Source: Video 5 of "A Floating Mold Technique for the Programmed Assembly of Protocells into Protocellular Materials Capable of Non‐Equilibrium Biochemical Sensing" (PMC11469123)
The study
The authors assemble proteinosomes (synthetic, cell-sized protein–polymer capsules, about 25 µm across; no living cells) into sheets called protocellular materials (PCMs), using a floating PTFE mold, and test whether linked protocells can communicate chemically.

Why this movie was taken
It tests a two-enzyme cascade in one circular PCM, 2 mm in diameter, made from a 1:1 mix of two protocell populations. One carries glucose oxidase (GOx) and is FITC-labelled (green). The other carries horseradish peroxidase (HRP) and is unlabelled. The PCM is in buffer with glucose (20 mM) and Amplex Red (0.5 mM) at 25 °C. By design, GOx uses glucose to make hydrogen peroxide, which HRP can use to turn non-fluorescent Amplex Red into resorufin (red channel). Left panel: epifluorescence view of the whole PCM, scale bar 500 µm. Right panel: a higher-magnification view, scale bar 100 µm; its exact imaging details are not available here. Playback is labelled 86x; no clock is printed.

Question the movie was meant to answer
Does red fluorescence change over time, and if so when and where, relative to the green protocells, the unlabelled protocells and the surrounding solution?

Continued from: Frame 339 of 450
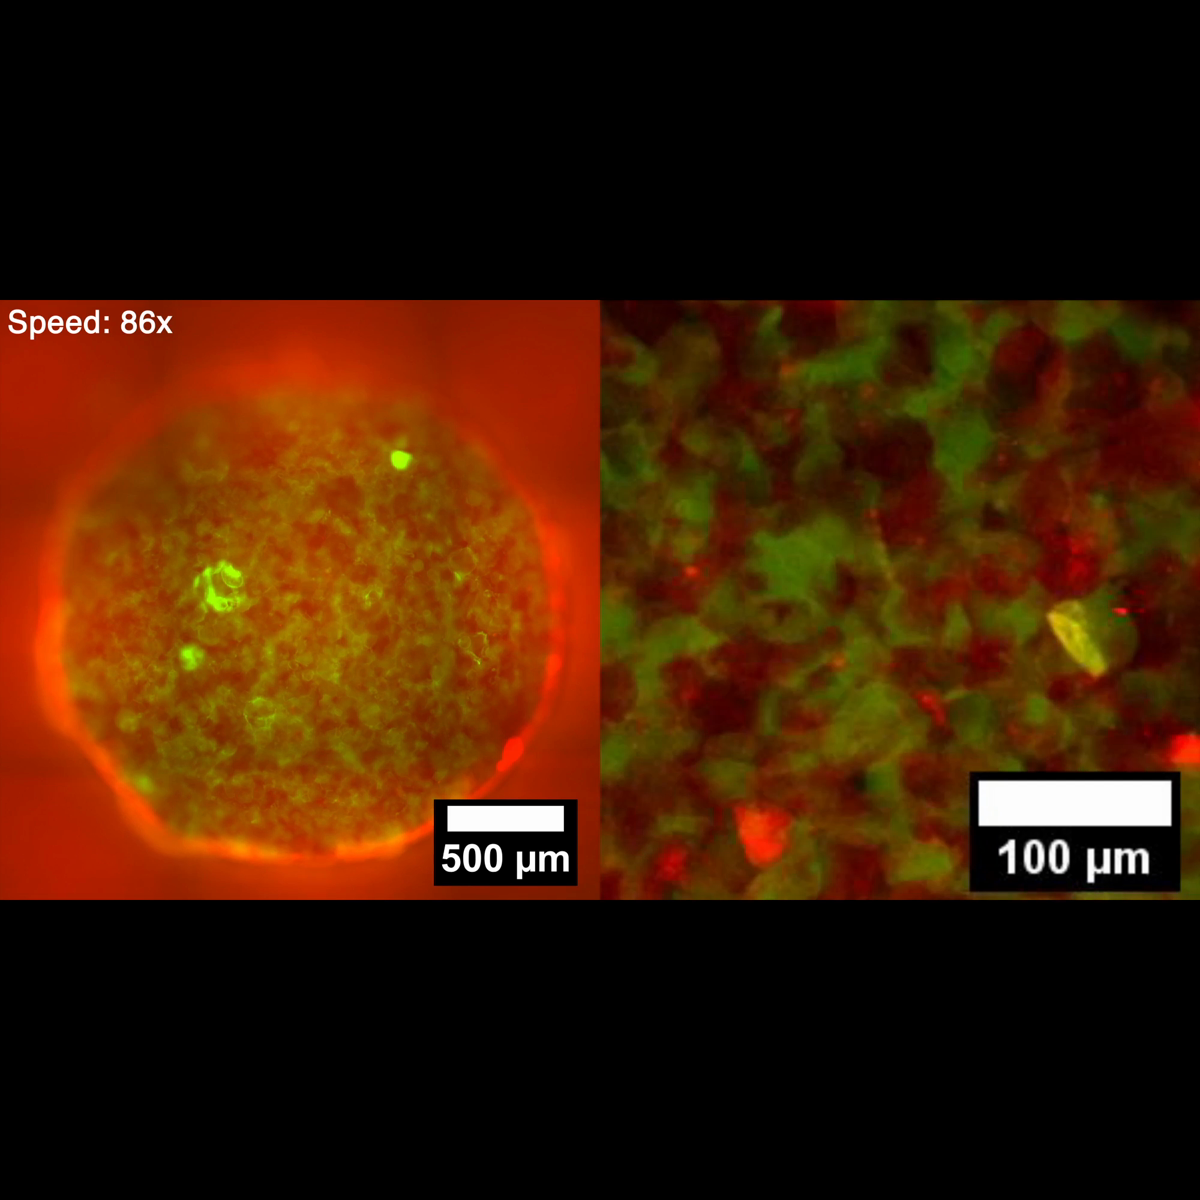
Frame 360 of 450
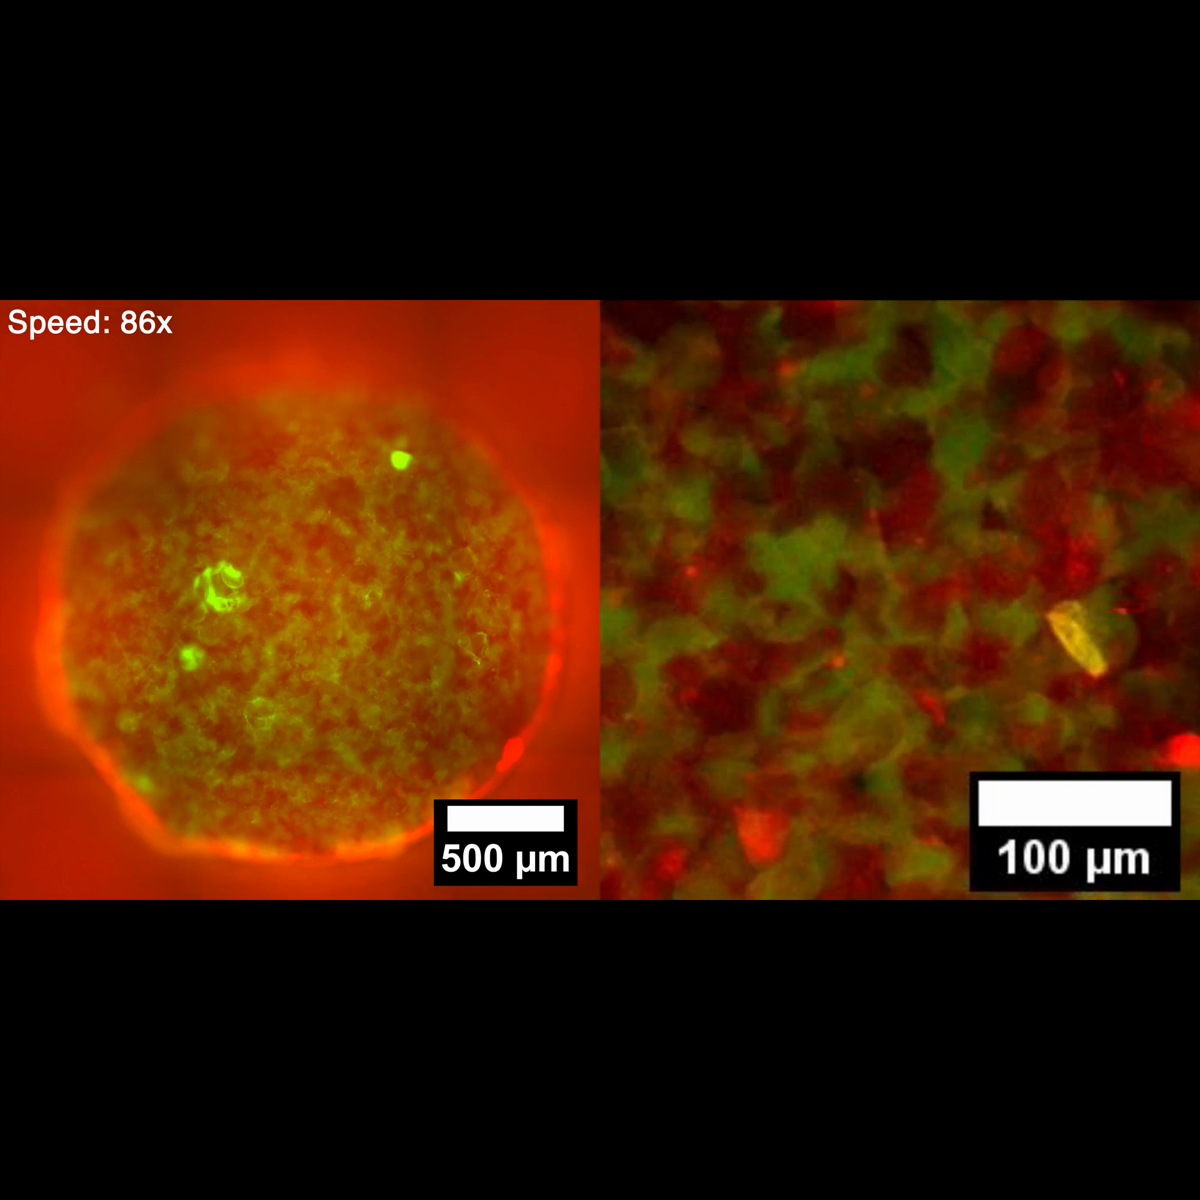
Resorufin is present across both protocell populations and still rising. Unlabelled gaps and GOx protocells gain the same amount, and the folded GOx-labelled structure gains more. Unlike the stepwise FITC drops before, this rise builds from view to view. It fits small, mobile dye leaving HRP protocells and entering or binding to GOx neighbours, with the folded structure offering stacked protein. Product would then be shared between the two populations, although peroxide conversion would still occur at HRP. Dye above or below the GOx protocells would look similar.

Part of the apparent shift is slow FITC loss. The focal plane is moving back through structures seen much earlier, and that change alone can dim many GOx protocells; bleaching or mild acidification could add to it.

HRP protocells still differ in brightness, but the differences are small beside the shared level. The bright patch fades and softens without moving, as expected if it is leaving focus. The whole disc, rim and solution still gain slowly, with the solution beside one margin gaining most.

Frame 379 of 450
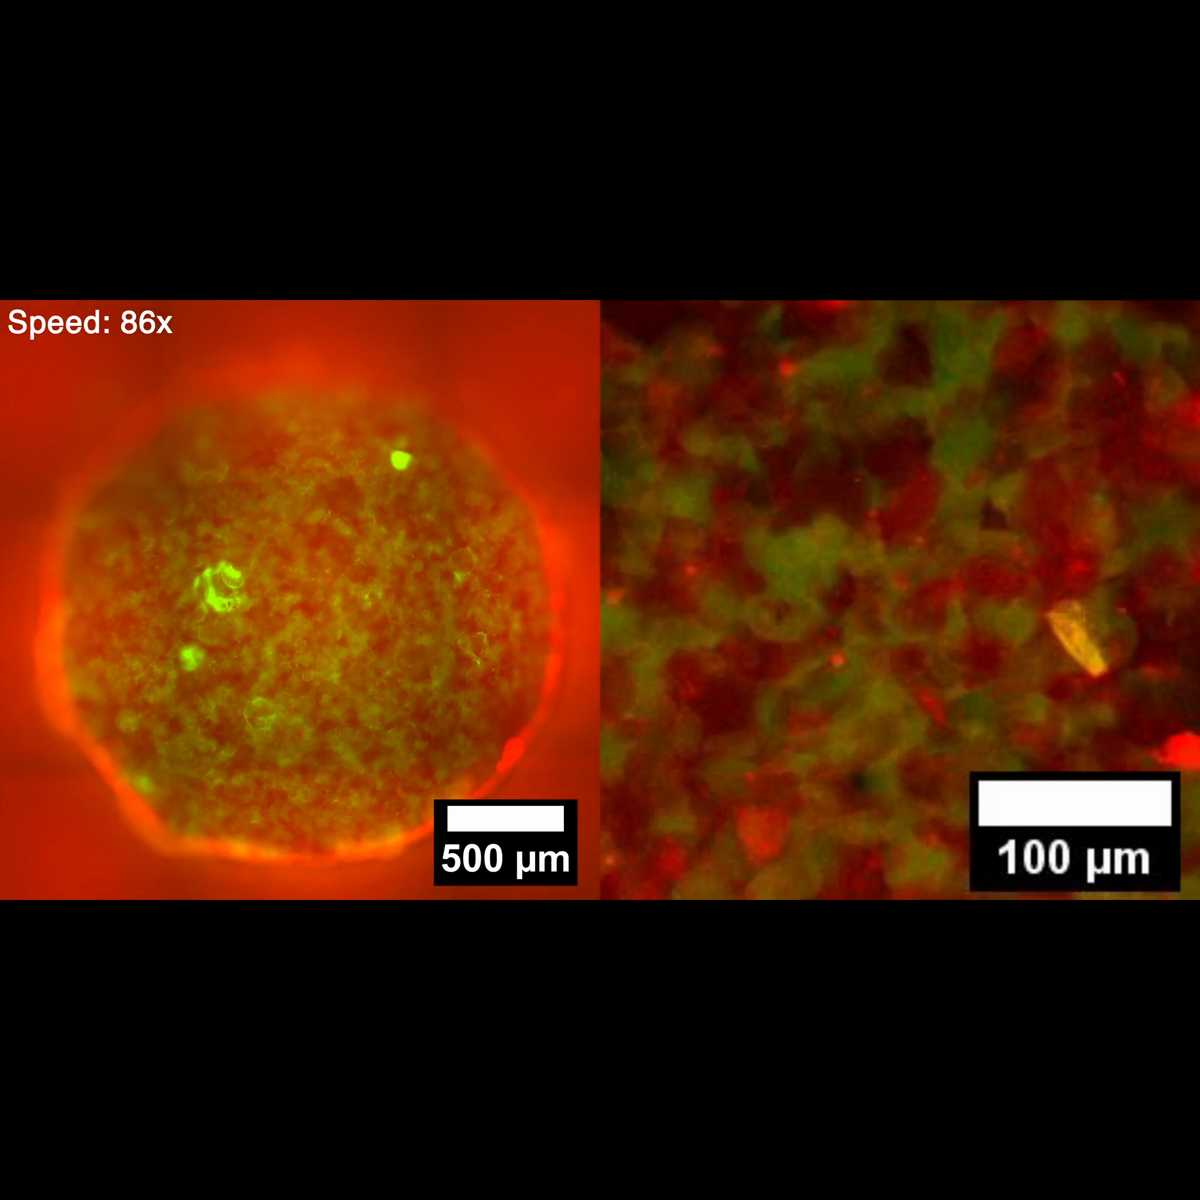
Resorufin is still accumulating, but the magnified rise is slowing: unlabelled bodies, including some near the large GOx protocell, strengthen only a little, and GOx protocells gain by a similar small amount. No front crosses the field. Slowing could mean that escape to the buffer is catching up with production, that substrate is being drawn down, or that depth is changing; the movie cannot separate these.

The bright patch does the opposite. It dims and its edge blurs into its surroundings, so the contrast between the strongest site and ordinary protocells narrows. The patch first appeared as the focal plane moved inward and is now fading as the view returns toward earlier structures, so leaving focus is the simplest explanation. Small resorufin-rich specks that stay crisp probably lie at another depth. Bleaching, further oxidation by HRP or slow release of bound dye could still contribute.

Some gaps remain darker than their neighbours. In the whole disc the interior gains only slightly, while the solution beside one margin continues to strengthen clearly.

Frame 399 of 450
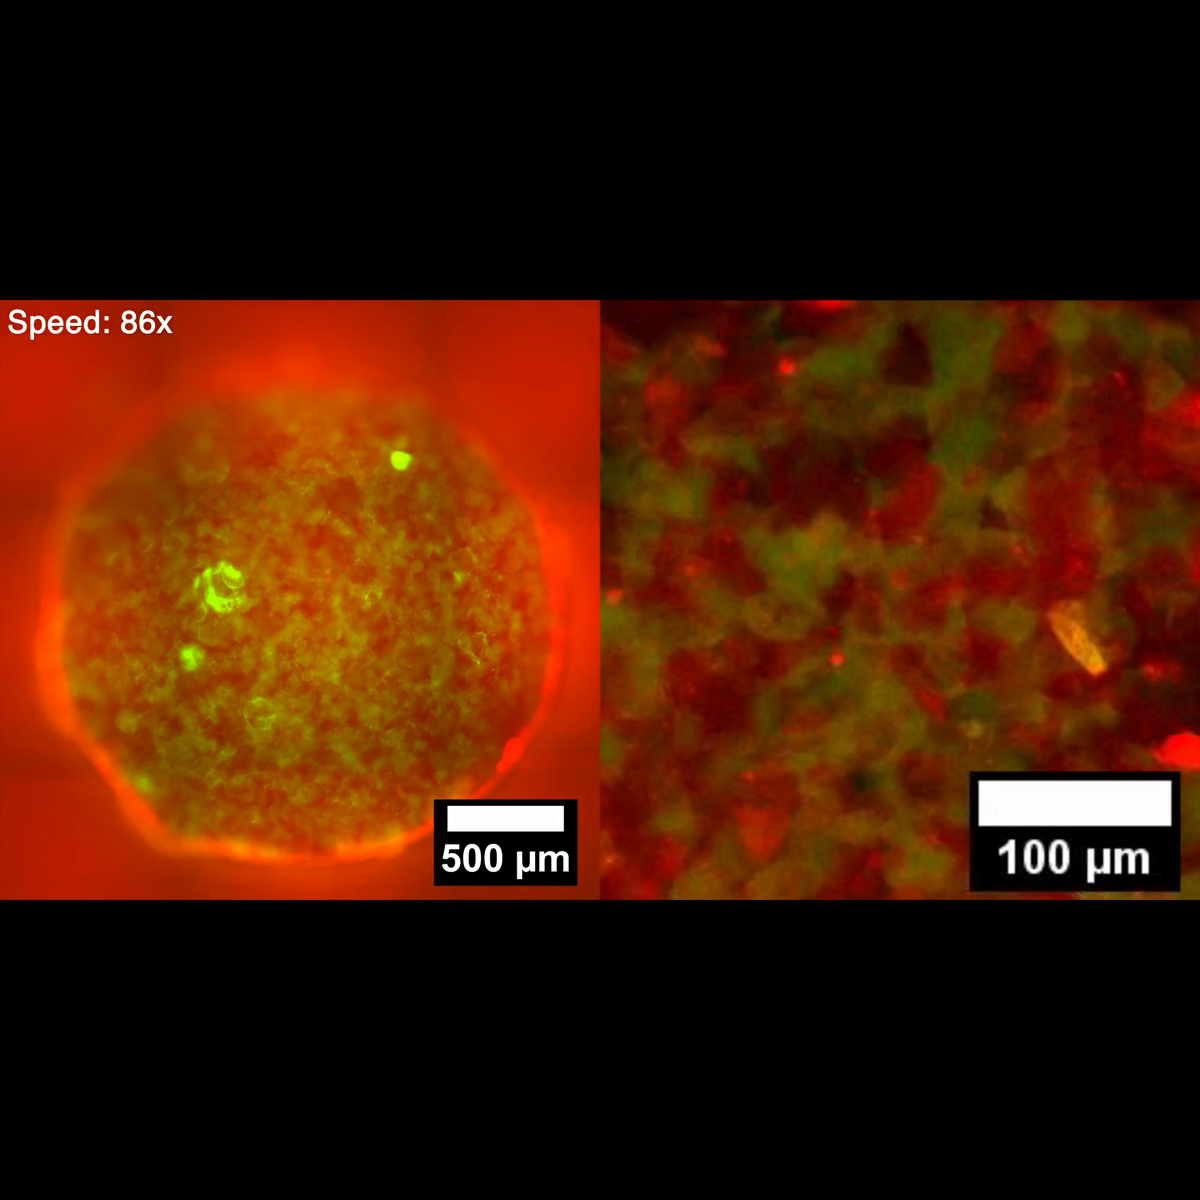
Resorufin gains in the magnified region are now small and near a plateau. The unlabelled bodies near the large GOx protocell look more even, others at the field's margin strengthen a little, and no front connects them. GOx protocells and gaps stay close in resorufin signal, as expected if mobile dye is widely shared; the darker gaps that survive may mark low dye retention, poor HRP loading or a different depth.

The protocell-sized patch fades further into its surroundings, yet another intense resorufin-rich body at the field's edge stays saturated. Bleaching or over-oxidation acting equally on all strong sites is therefore less likely, though saturation could hide a loss there. Continued depth change at the patch fits best, because GOx protocells around it also go on changing outline. The folded GOx-labelled structure looks more resorufin-rich mainly because its FITC weakens.

The whole disc brightens by a few percent in both FITC and resorufin channels. A change shared by unrelated dyes is more likely illumination or detection than a burst of synthesis, although the solution beside one margin gains more than that.

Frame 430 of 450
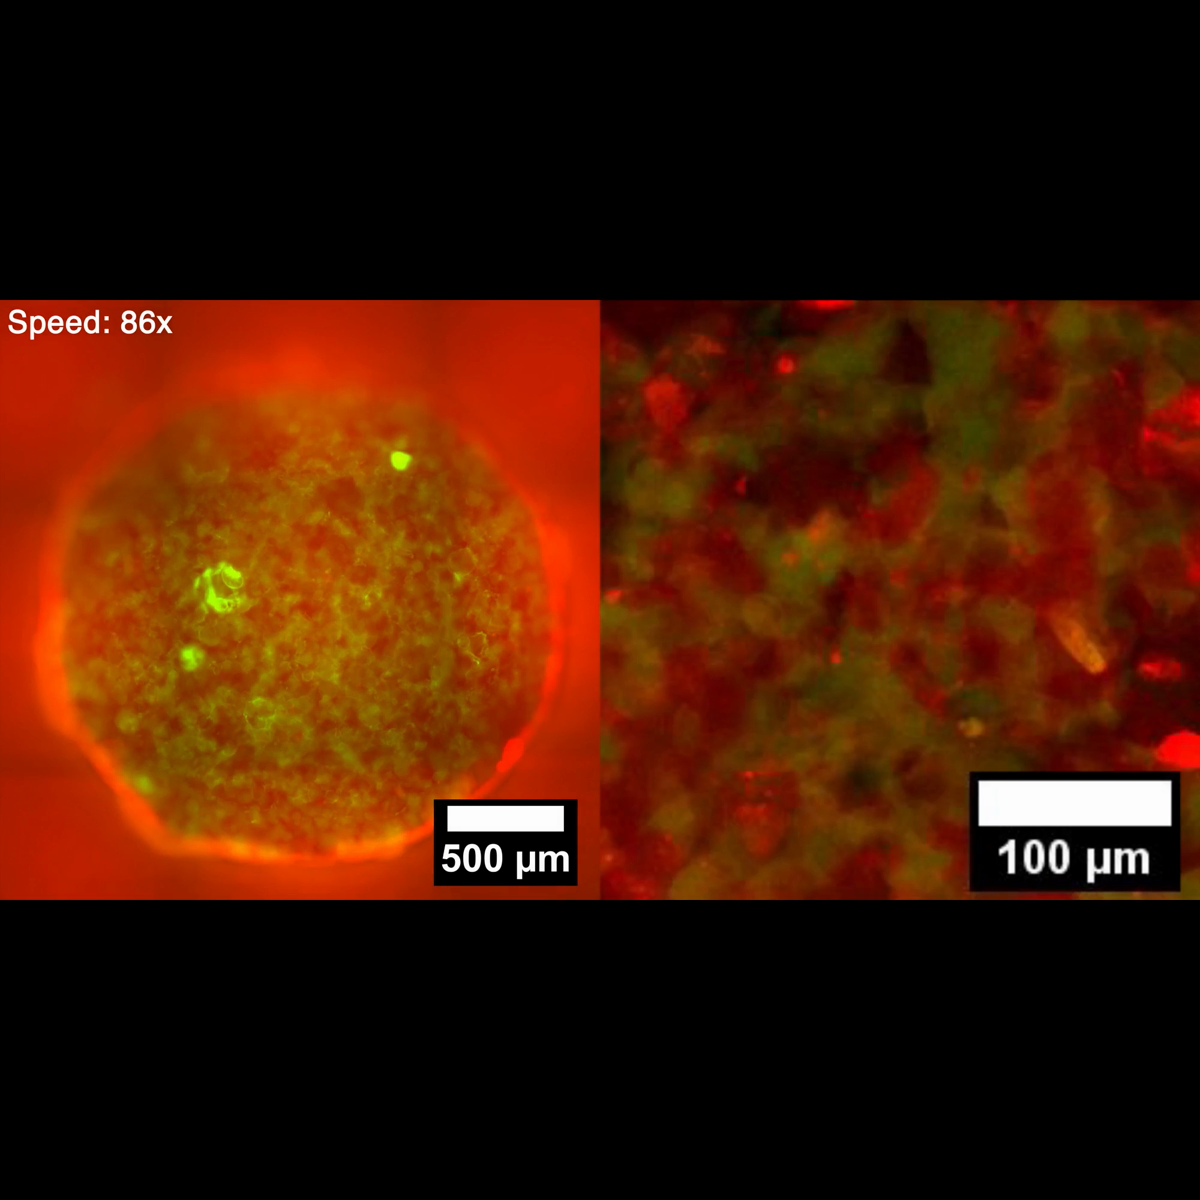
The magnified region has stopped gaining resorufin overall; its signal levels off and dips slightly across GOx protocells and gaps alike. Depth now changes more than chemistry seems to. A few resorufin-rich bodies near the field's margins brighten and gain crisp edges or bright flecks, while a small one in the middle softens and the folded GOx-labelled structure dims and blurs. A small FITC-containing body near that structure sharpens instead. Such opposite changes among fixed neighbours fit the focal plane moving on through the sheet toward structures seen early in the recording. A true balance between production and escape, bleaching, or substrate running down could also flatten the rise.

Some differences between HRP protocells may therefore be differences in depth rather than enzyme loading or dye retention.

FITC weakens further across many GOx protocells, much of it as expected from returning to a dimmer plane, with bleaching or mild acidification possible. The whole disc drops a few percent in both channels at the start, undoing the shared brightening just before, and then resumes a slight gain in the solution, so the chemistry outside has not ended.

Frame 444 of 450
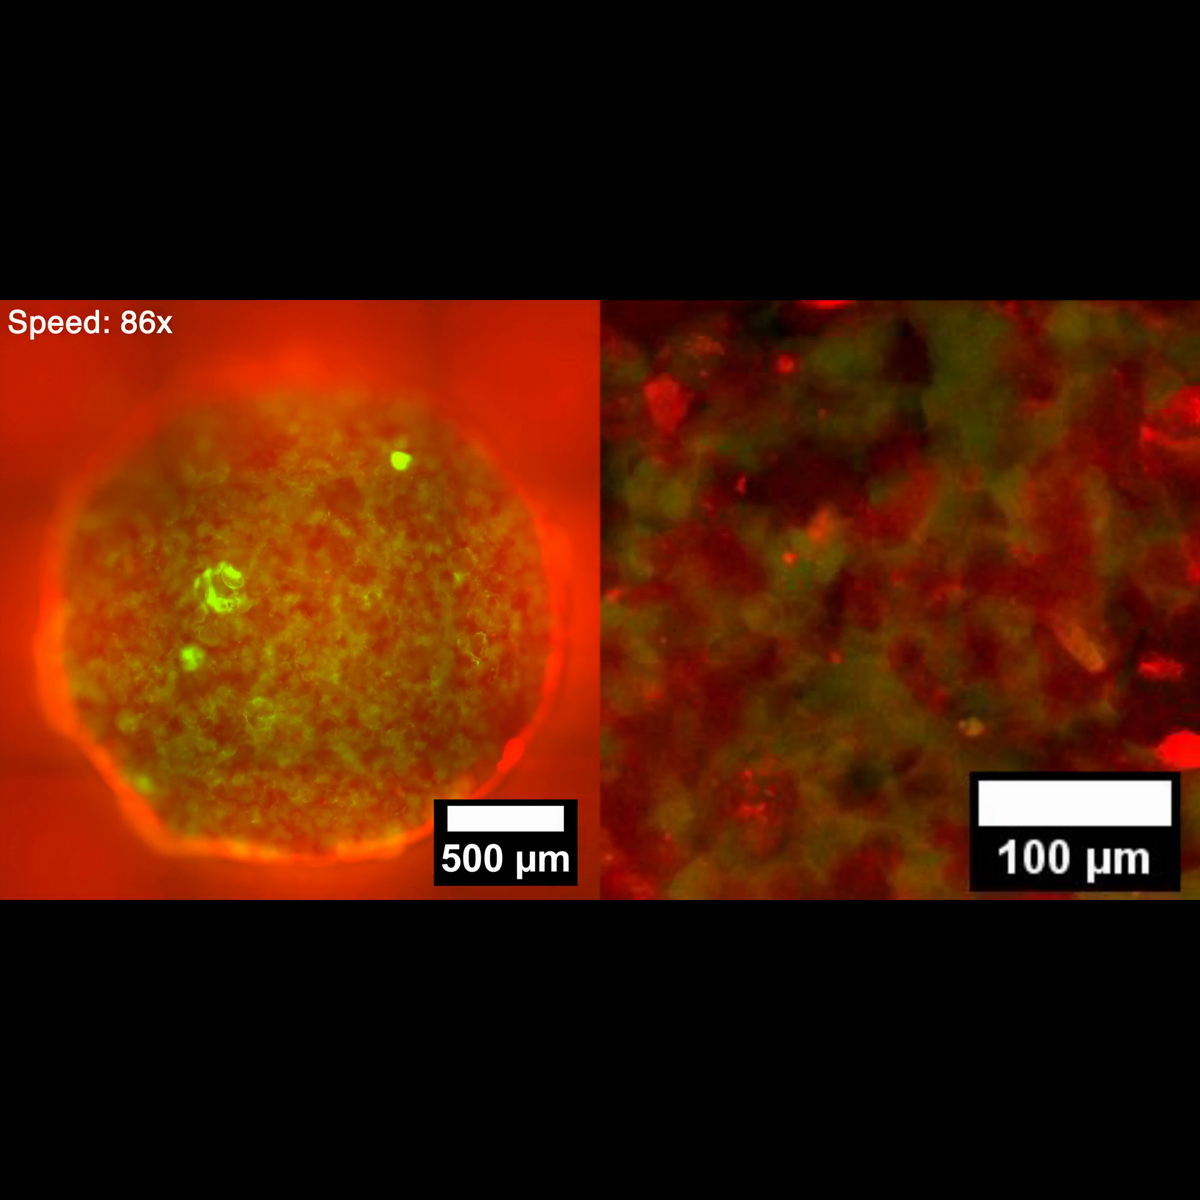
The magnified region shows no clear new resorufin gain, so any remaining synthesis is hidden by depth changes and small next to the dye already present. The folded GOx-labelled structure keeps losing FITC and fine texture, while small resorufin-rich specks beside another GOx cluster sharpen and the once-bright patch breaks up into flecks. Such opposite changes at fixed positions again fit the focal plane moving through the linked sheet.

The whole disc has risen throughout: the solution, weak in the resorufin channel at the start, is now about three times stronger, and the once FITC-dominated interior has risen more than fourfold in this channel. The rise slowed in the interior but is still perceptible in the solution.

Overall, resorufin probably built up across the material and the buffer together, with HRP the expected source, GOx protocells sharing the dye, and a few bodies holding much more of it. The bright solution may partly reflect its depth or Amplex Red oxidised outside protocells by leaked HRP or light; controls lacking GOx, HRP or glucose would be needed to establish peroxide exchange.

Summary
This non-living material divides one pathway between two linked protocell populations. By design, GOx protocells turn glucose into peroxide, and HRP protocells spend it making resorufin. Times assume 25–30 frames per second, about 21–26 minutes in all, with a new recorded view every ten frames (about half a minute).

In the whole disc, resorufin-channel signal rises from the first views in interior, rim and solution together, fastest at the start inside the disc. By frame 444 it is about three times its starting level in solution and more than four times in the interior. The magnified view stays near zero until about frame 190, becomes widespread by frame 251, rises almost steadily to about frame 340 and levels off near frame 395. Its late onset is at least partly a display floor.

The magnified focal plane also moves: it drifts through the sheet until about frame 195, holds to about frame 245, then returns. Frame 335 revisits the structures of frame 145, and frame 375 those near frame 115; frame 445 only approaches those of frame 25. These matched planes show a real resorufin gain. The bright patch also gains at steady depth (frames 195–245), whereas its later fading is largely depth.

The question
Partly answered. Resorufin-channel fluorescence does rise. In the whole disc no front crosses from edge to centre, and the interior reaches half its rise by about frame 145 (7–8 min), before the solution (frames 185–275, depending on the side). The solution beside one margin gains most late. Final levels are lower inside than out, but stitching shades the image and makes that comparison weak.

In the magnified view, green (FITC, GOx) protocells and unlabelled gaps gain almost equally. Gaps seem to fill first because FITC hides dim resorufin signal in the overlay; in the resorufin channel alone, FITC-rich areas are slightly ahead. FITC is stable from frame 225 to 305 while resorufin rises several-fold, so bleed-through cannot explain the gain. Light from other depths may, however, blur the two populations together. The match of gaps to HRP protocells is inferred, because HRP is unlabelled. Without GOx-free, HRP-free or glucose-free controls, the movie fits peroxide signalling but does not prove it.

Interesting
1. Interior and solution brighten together, with no visible lag. Substrates may enter through the sheet's faces and dye may escape at once, or the interior signal may be dye in overlying solution. Leaked HRP is possible, and light can drive Amplex Red to resorufin autocatalytically in other assays (PMC7954804). The timing is fairly certain, the cause is not. Test: take optical sections, assay buffer after removing the material, add catalase to the buffer, and image in the dark between exposures.

2. A few bodies are intense and grainy beside neighbours that share a common lower level (frames 231, 339, 444). HRP-rich or collapsed protocells may bind dye. The local excess is clear, but binding is a guess. Test: label HRP with a far-red dye, add ready-made resorufin, and photobleach single protocells to measure exchange.

3. FITC in the magnified GOx protocells drops in two steps, by about 13% at frame 311 and 30% at frame 321, while the whole disc shows no step. That is almost certainly illumination, detection or display, not acid from gluconolactone. Planes revisited before the steps show no FITC loss; the slower decline afterwards is largely the return to dimmer planes, with some bleaching or acidification possible. Test: use a ratiometric pH dye, omit glucose, and keep exposure and depth fixed.

